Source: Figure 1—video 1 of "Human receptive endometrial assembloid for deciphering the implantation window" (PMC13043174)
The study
The authors dissociate endometrium from women of reproductive age into single cells or small cell masses, embed them in Matrigel drops, and let them grow as three-dimensional cultures (assembloids) that contain epithelial, stromal and immune cells. They then compare cultures kept in expansion medium with cultures given different hormone mixtures.

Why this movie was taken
It is part of the basic description of the cultures. It shows the control (CTRL) condition, in expansion medium (with Noggin, EGF, FGF2, WNT-3A and R-Spondin1 among its components) without added hormones. It is a single field of transmitted-light images with no fluorescent marker, taken at 100x on a KEYENCE BZ-X800E time-lapse microscope over 72 h. White arrows mark endometrial glands; yellow-orange arrows mark stromal cells. The arrows are overlaid at fixed image positions. The "72h" in the printed title is the total duration, not a running clock. The frame interval, day of culture at the start and scale bar are not given.

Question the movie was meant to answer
How do the glands and the stromal cells look and behave over time in these cultures, and how are they arranged relative to each other?

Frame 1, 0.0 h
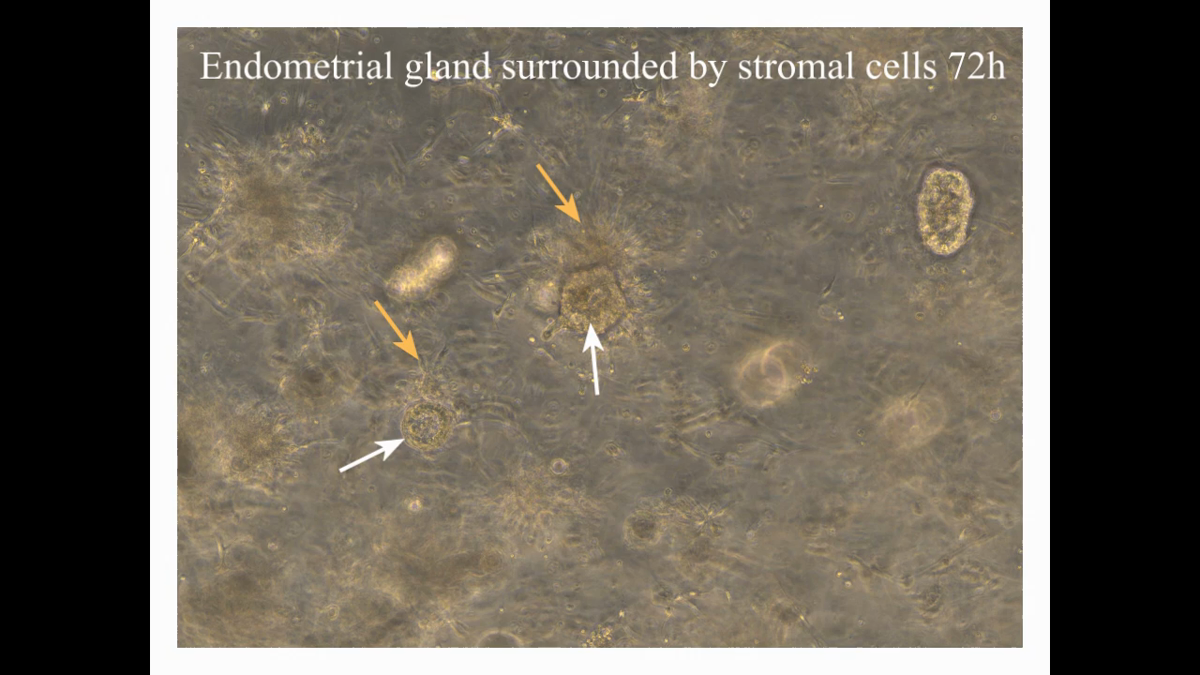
The human endometrium pairs epithelial glands with a supporting stroma, and here both have rebuilt themselves from dissociated tissue inside Matrigel. Endometrial epithelial cells normally form polarised, hollow glands whose lumen receives secretion, while stromal fibroblasts crawl, pull on matrix and exchange paracrine signals with the epithelium. In this medium, WNT-3A and R-Spondin1 sustain WNT signalling, Noggin blocks BMP, and EGF and FGF2 promote growth. Without added estrogen or progestin, this control shows baseline growth and organisation rather than hormone-driven receptivity.

The culture is already established at the first frame. The smaller marked gland is a compact sphere with a distinct cellular rim around a granular centre, probably a lumen holding secretion or shed cells, though transmitted light cannot prove it. Stromal cells gather mainly on one side of it and extend thin processes into the gel. The larger marked gland abuts a dense, radiating stromal tuft, so contact is close but uneven. Other glands, such as the smooth oval one, have no obvious stromal cluster in this focal plane, while spindle-shaped cells spread through the matrix between them. Immune cells cannot be identified without markers. The coming frames can test whether glands expand and whether stroma migrates, wraps or pulls on them.

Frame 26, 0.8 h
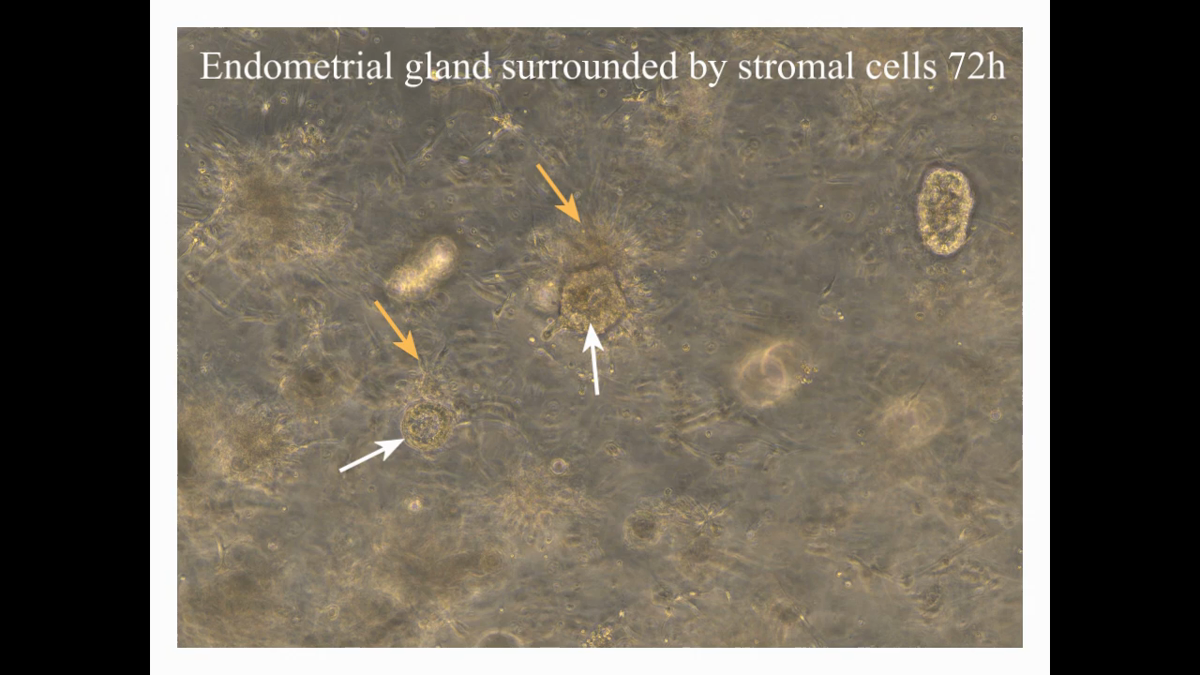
This view gives no new information about the glands or the stroma, because the culture was photographed about once an hour and the first image is still on screen. The unchanged gland outlines, granular interiors and radiating stromal processes therefore say nothing about how fast either tissue moves.

Gland growth depends on cell division and on fluid building up in the lumen, which usually take hours to days, so hourly images suit the epithelium. Fibroblasts in soft gels can shift or reshape their processes within an hour, so their fastest movements would fall between images. Slow migration, process extension and cell rounding that lasts for hours should still be visible. Whether the stroma wraps or pulls on the glands remains open.

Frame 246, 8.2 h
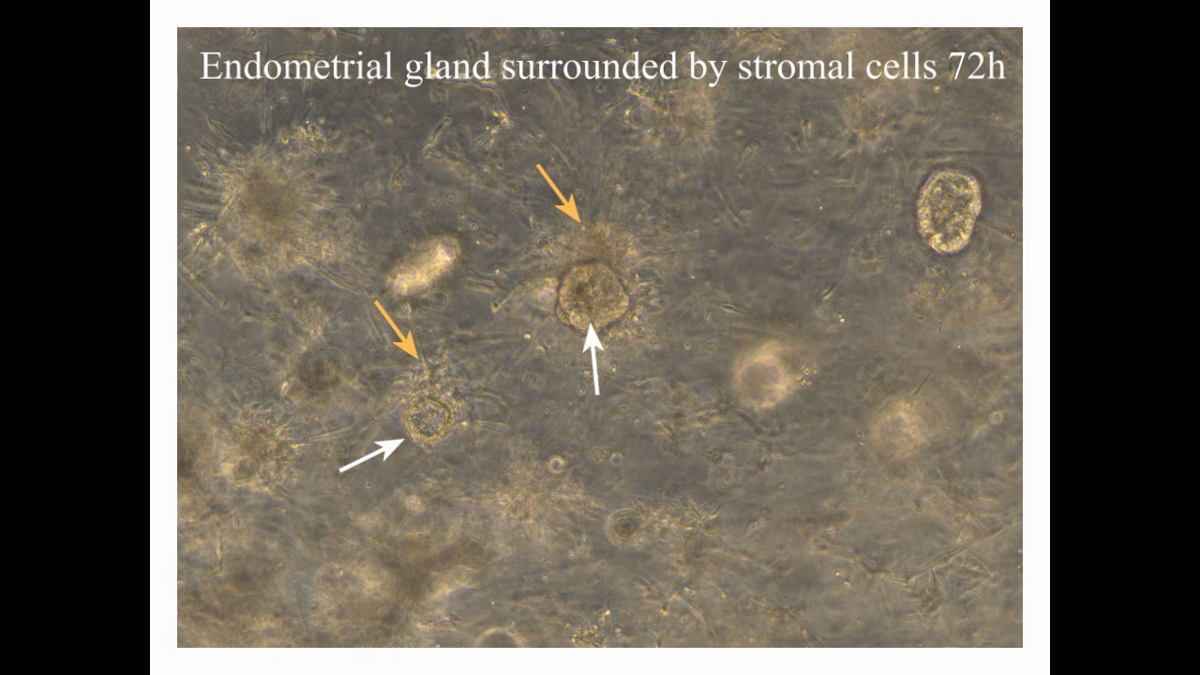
The glands are now visibly remodelling. The larger marked gland loses its angular outline and the stalked projection on the side away from its stromal tuft, which is drawn in by about 4 h, and becomes smoother and rounder. Its epithelium has probably rounded up through cortical actomyosin tension and cell-cell adhesion, perhaps helped by lumen pressure, although an attached stromal cell may instead have let go or left the focal plane.

The oval gland grows broader without lengthening, and its rim separates more clearly from an irregular interior. That fits fluid entering a lumen, but focus also shifts over this interval, so neither secretion nor growth is proven. The smaller marked gland hardly enlarges but edges toward its stromal cluster. Small bodies in the gel around it move the same way, though less far, while bodies farther off hardly move. The gland is thus partly carried by its local matrix, which stromal traction or settling of the gel could both explain. The stroma keeps its one-sided arrangement and has not wrapped either gland.

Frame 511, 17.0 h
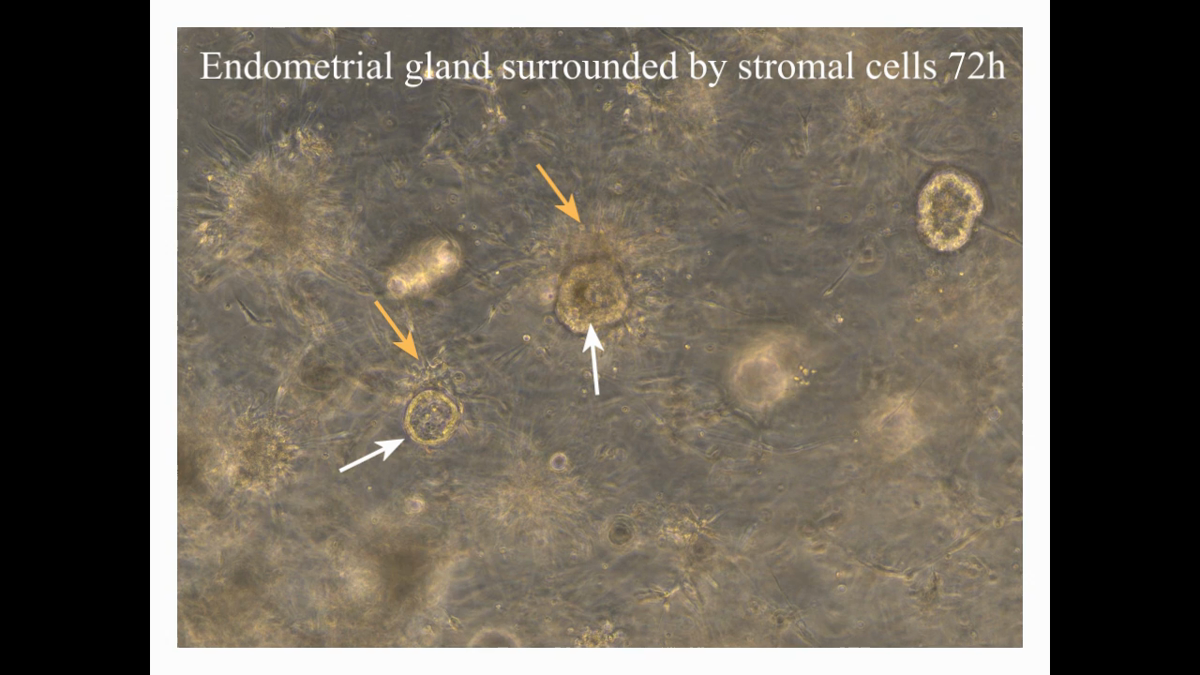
The smaller marked gland is becoming a clearer hollow cyst, mainly by thinning its wall rather than by growing. Between about 9 and 14 h its thick, crumpled rim smooths into a narrower ring, and the middle of the wall moves outward by about a quarter over the whole interval while the outer diameter scarcely changes. The lumen therefore probably enlarges at the expense of the wall. Epithelia around closed lumens often do this by moving ions and water inward, though flattening or rearrangement of the cells would look similar. Because focus also drifts, part of the sharper rim may be optical.

The gland's centre now stays in place, so its earlier shift toward the stroma does not continue. Its stromal cluster remains on that side, still extending short processes without enclosing the gland.

The other glands do not expand: the larger marked gland keeps nearly the same size, while the oval gland shows a thick wall around a compact dark centre and a notch in its flank, where a thin straight process from the gel reaches it. Each gland therefore seems to follow its own course, even in shared medium.

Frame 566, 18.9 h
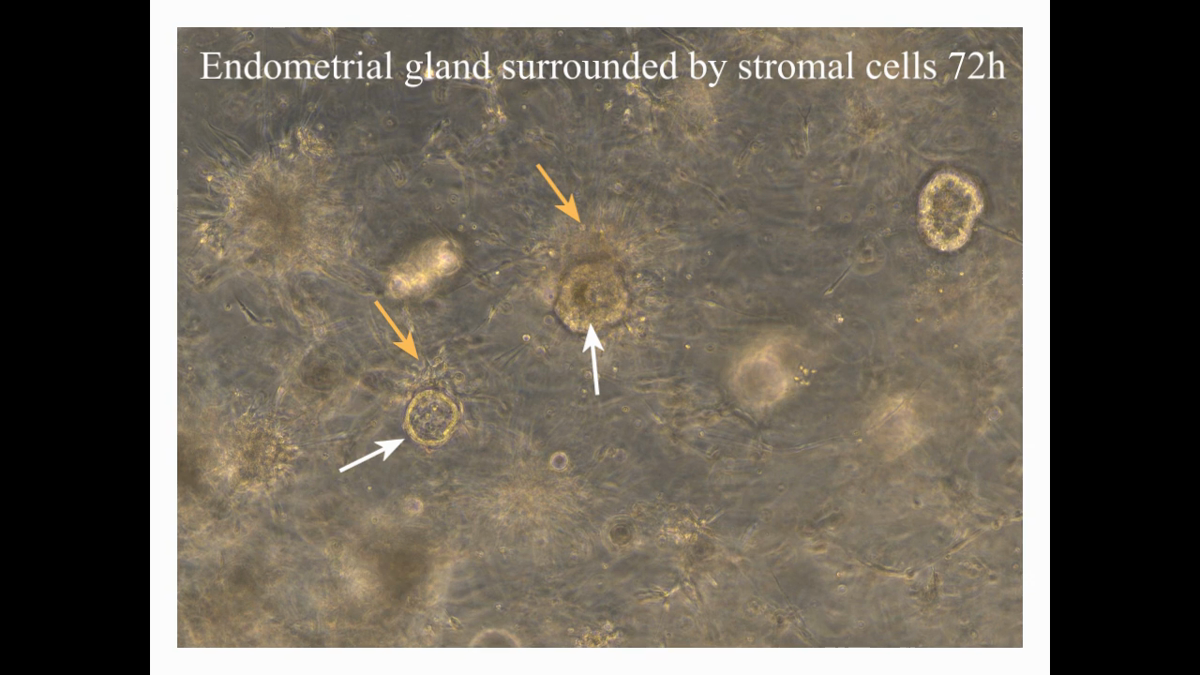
The smaller marked gland now holds its cystic form rather than inflating. Its rim stays continuous around a granular, paler interior and its diameter does not measurably change over nearly two hours. Any fluid entering the lumen is probably slow, or balanced by leakage and by the resistance of the wall and gel. Its stromal cells shift their short processes only slightly and remain on the same side, so the epithelium keeps its shape without an enclosing stromal sheath in this plane.

The oval gland also holds steady: its thick wall, compact granular centre and outline are almost the same as two hours earlier, and its flank notch persists beside the thin process in the gel. The thick wall is therefore a lasting state of this gland, as expected if its cells are still tall and its lumen little inflated. The larger marked gland also keeps its size and its stromal tuft, with only minor changes in internal texture.

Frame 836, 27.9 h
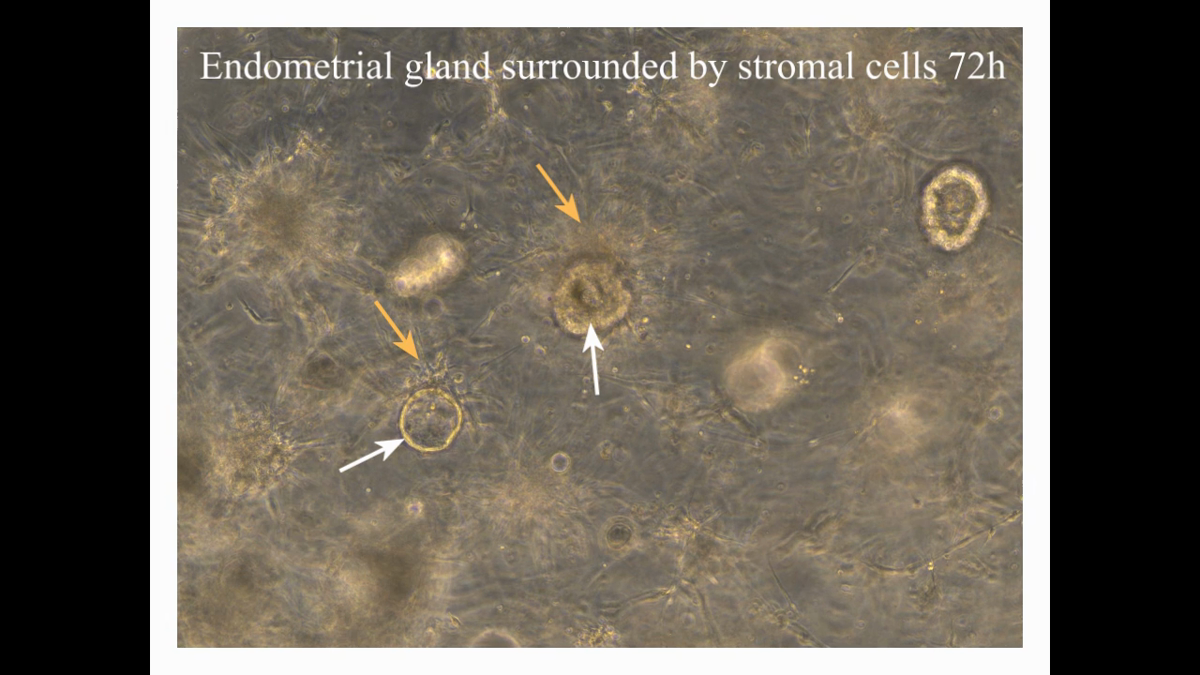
The smaller marked gland has resumed inflating, so its earlier pause was only a plateau. From about 20 h its diameter grows steadily, reaching some 15% more in all, which is about half again in volume if it is a sphere. Its wall becomes thinner and smoother around a paler, less crowded interior. Thinning while widening suggests that fluid entering the lumen is stretching the epithelium faster than cell division thickens or replenishes it, although focus may sharpen the rim.

The wall facing the stroma advances only about half as far as the opposite side. The stromal cells or their matrix may resist expansion there, but they neither wrap the gland nor visibly drag it.

The larger marked gland broadens by only a few percent, mostly sideways, with a more distinct dark centre, possibly a lumen. The oval gland's flank notch becomes shallower and its outline more even, while its wall stays thick around the same compact core. Its epithelium is rounding up without yet thinning, so any filling there is still small.

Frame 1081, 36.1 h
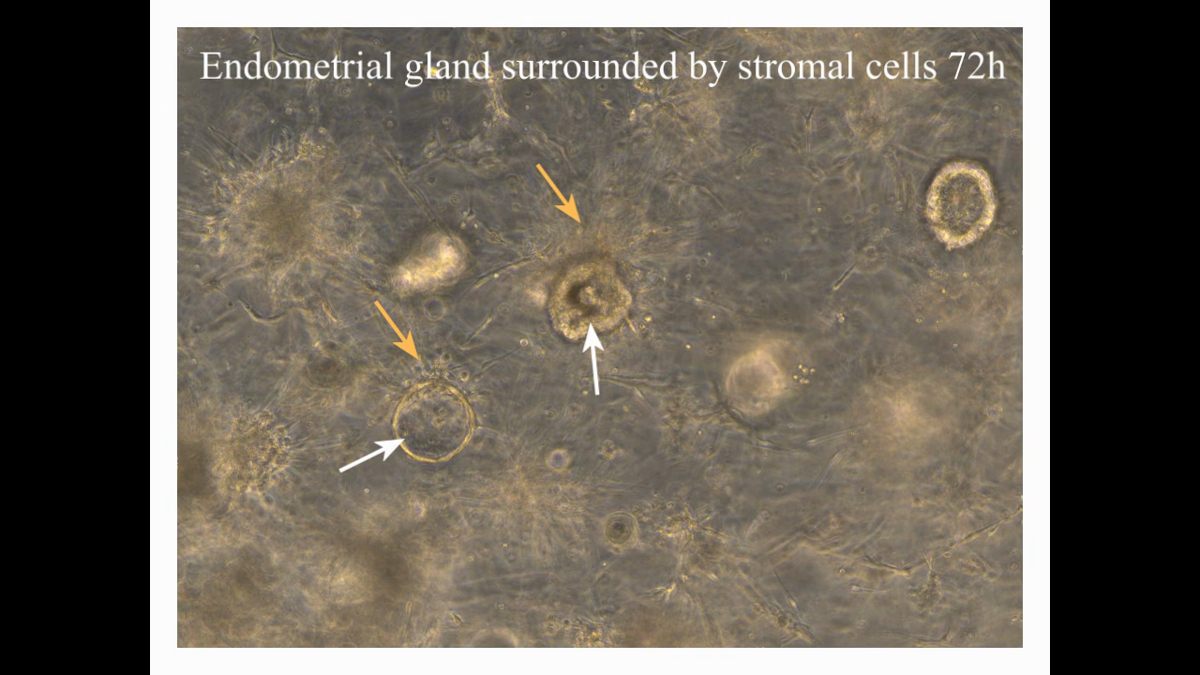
The smaller marked gland is now inflating much faster, gaining nearly a third in diameter in about eight hours, which roughly doubles its volume if it is a sphere. It widens steadily with no visible collapse, so its epithelium is probably still well sealed while ions and water enter the lumen. The wall stays thin and continuous around a clearer interior with a few granules. Doubling this quickly favours fluid-driven stretching over division alone, though neither is measured directly.

The gland now also pushes toward its stromal cluster, so the resistance I suggested at 27.9 h was at most partial. The stromal cells remain attached on that side as the wall advances toward them, and a second thin contour along one flank could be a flattened stromal process or a fold in the wall.

The larger marked gland gains a more lobed rim and a sharper dark centre but widens only slightly. The oval gland's core becomes broader and paler within an almost unchanged outline, again consistent with internal rearrangement or focus.

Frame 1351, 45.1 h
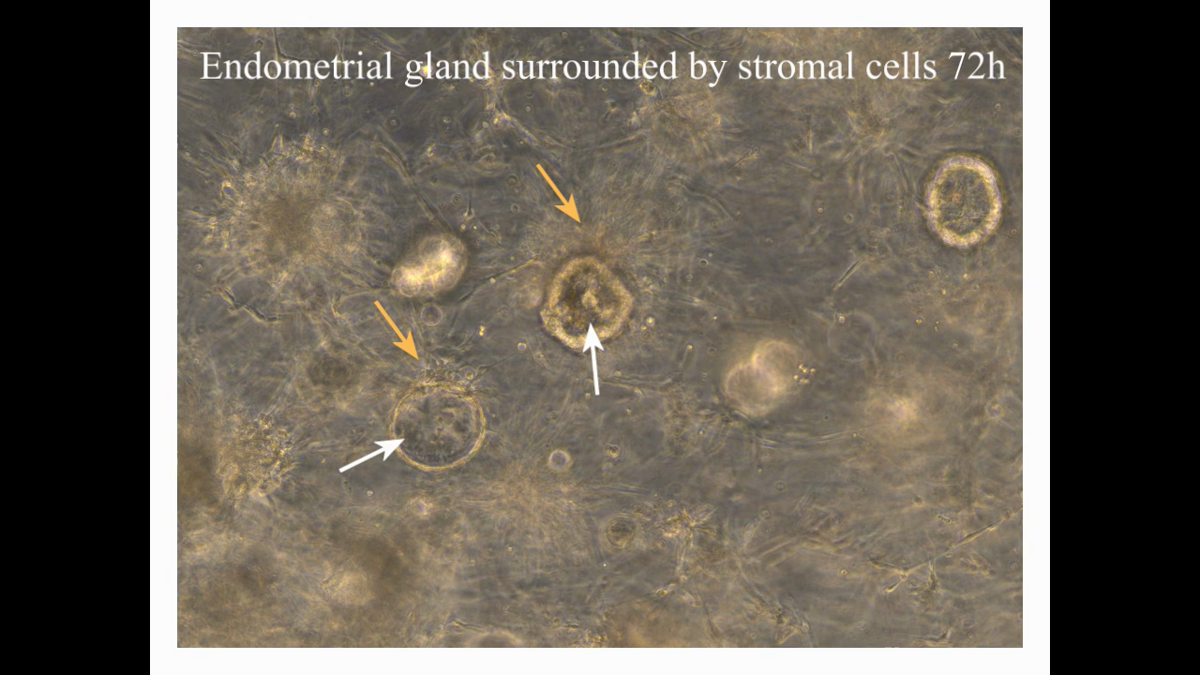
The smaller marked gland keeps inflating, but more slowly: its diameter grows by roughly 15% over nine hours, about half again in volume if spherical. Fluid entry probably still exceeds leakage, while wall tension and gel resistance rise. The wall beside the stroma no longer advances; the gland spreads mostly sideways and away from it, becoming broader than it is deep. Local resistance on the stromal side therefore regains support. The stromal cells sit as a lower cap against that wall but still do not enclose the gland.

The stroma itself also changes. Between the two marked glands a slender cell shortens from about 41 h and by 43 h has become two bright, touching round bodies, as a dividing fibroblast would, although shape alone cannot exclude simple retraction or injury.

The larger marked gland is now opening too. Its lobed rim closes into a smoother, more continuous ring, and the dark space widens around a paler central mass as the gland gains about 14% in diameter. This strengthens the case for a lumen, with shed cells or secretion probably inside. The oval gland broadens modestly, so cyst formation looks shared, though staggered.

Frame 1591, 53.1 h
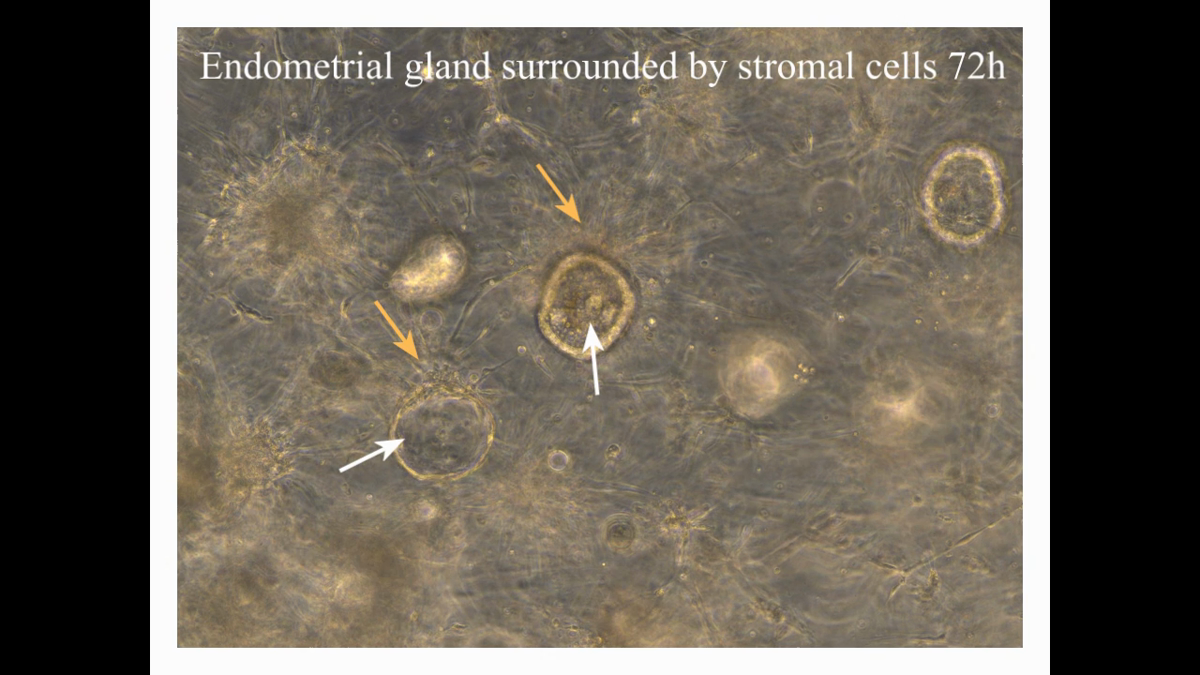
The smaller marked gland is still expanding at a reduced pace, and the larger gland and the oval gland are now growing about as fast. The smaller gland gains roughly 8% in diameter over eight hours in both directions, its thin wall intact around a clear lumen. Fluid entry may be moving toward balance with leakage and with wall and gel resistance. Beside the stroma its wall stops advancing and a layered band of doubled contours appears along one shoulder, either stromal cells lying along the wall or a fold of epithelium; the tuft above it stays low and granular.

The stroma between the marked glands remodels. The paired round bodies elongate again into a slender cell by about 50 h, which fits recovery after division better than death, although two separate daughters cannot be resolved. Beside them a long fibroblast process, about as long as the smaller gland is wide, thickens and comes to run from that gland's tuft toward the larger gland's tuft.

The larger marked gland gains about a tenth in diameter, and its rim becomes smoother as the central mass breaks into scattered granular clumps, probably shed cells or secretion. The oval gland also gains about a tenth as its wall thins, so its lumen is now filling too.

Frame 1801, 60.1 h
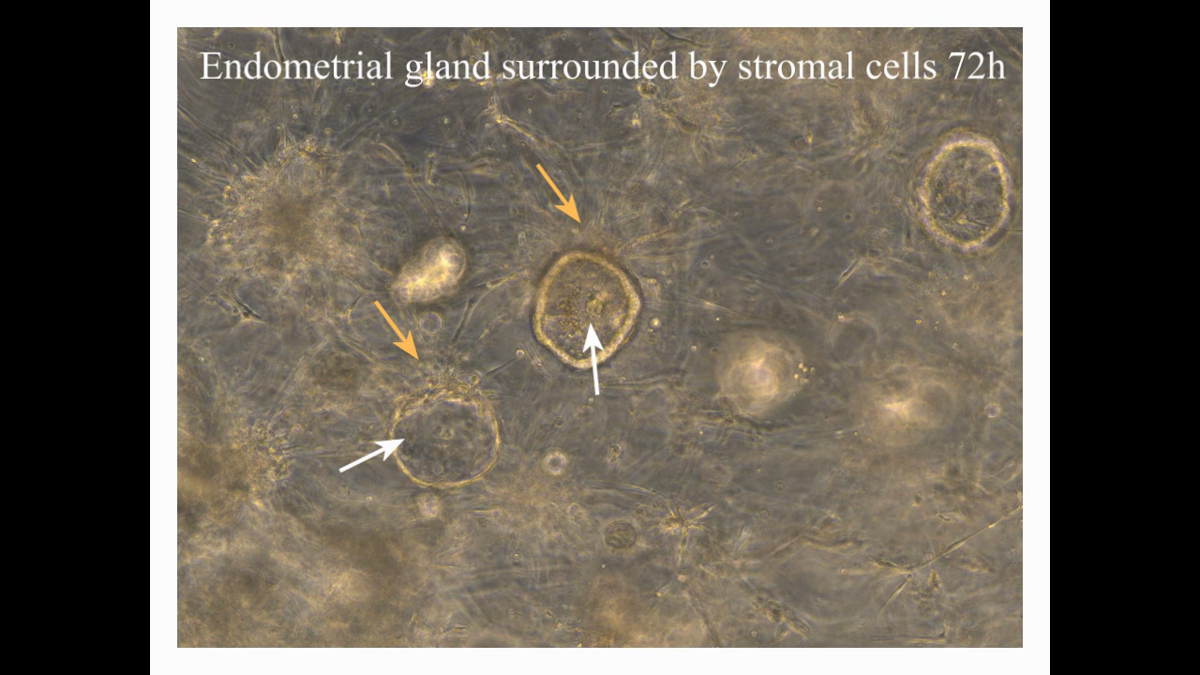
All three clear glands are now inflating together, with the late starters overtaking the first. The oval gland grows fastest in proportion: its diameter rises steadily by 10-15% over seven hours while its wall stays thin and its interior opens. The larger marked gland gains about a tenth, and its central clumps give way to finer granules, as if shed cells or secretion were breaking up or dispersing. The smaller gland gains a little less than a tenth, along both axes and at about the pace of the previous interval, so it has not yet come to balance.

Both marked glands expand mainly away from their stroma: the stromal side of each hardly moves while the opposite side advances. The oval gland weakens the obvious explanation, however. It has no visible stromal cap, yet it too extends far more at one end than at the other. Uneven gel or uneven support around each gland could therefore bias expansion as well as stromal anchoring could.

The long fibroblast process between the tufts of the marked glands persists. A nearby dense, bean-shaped body does not clearly expand, perhaps because it lacks a sealed lumen.

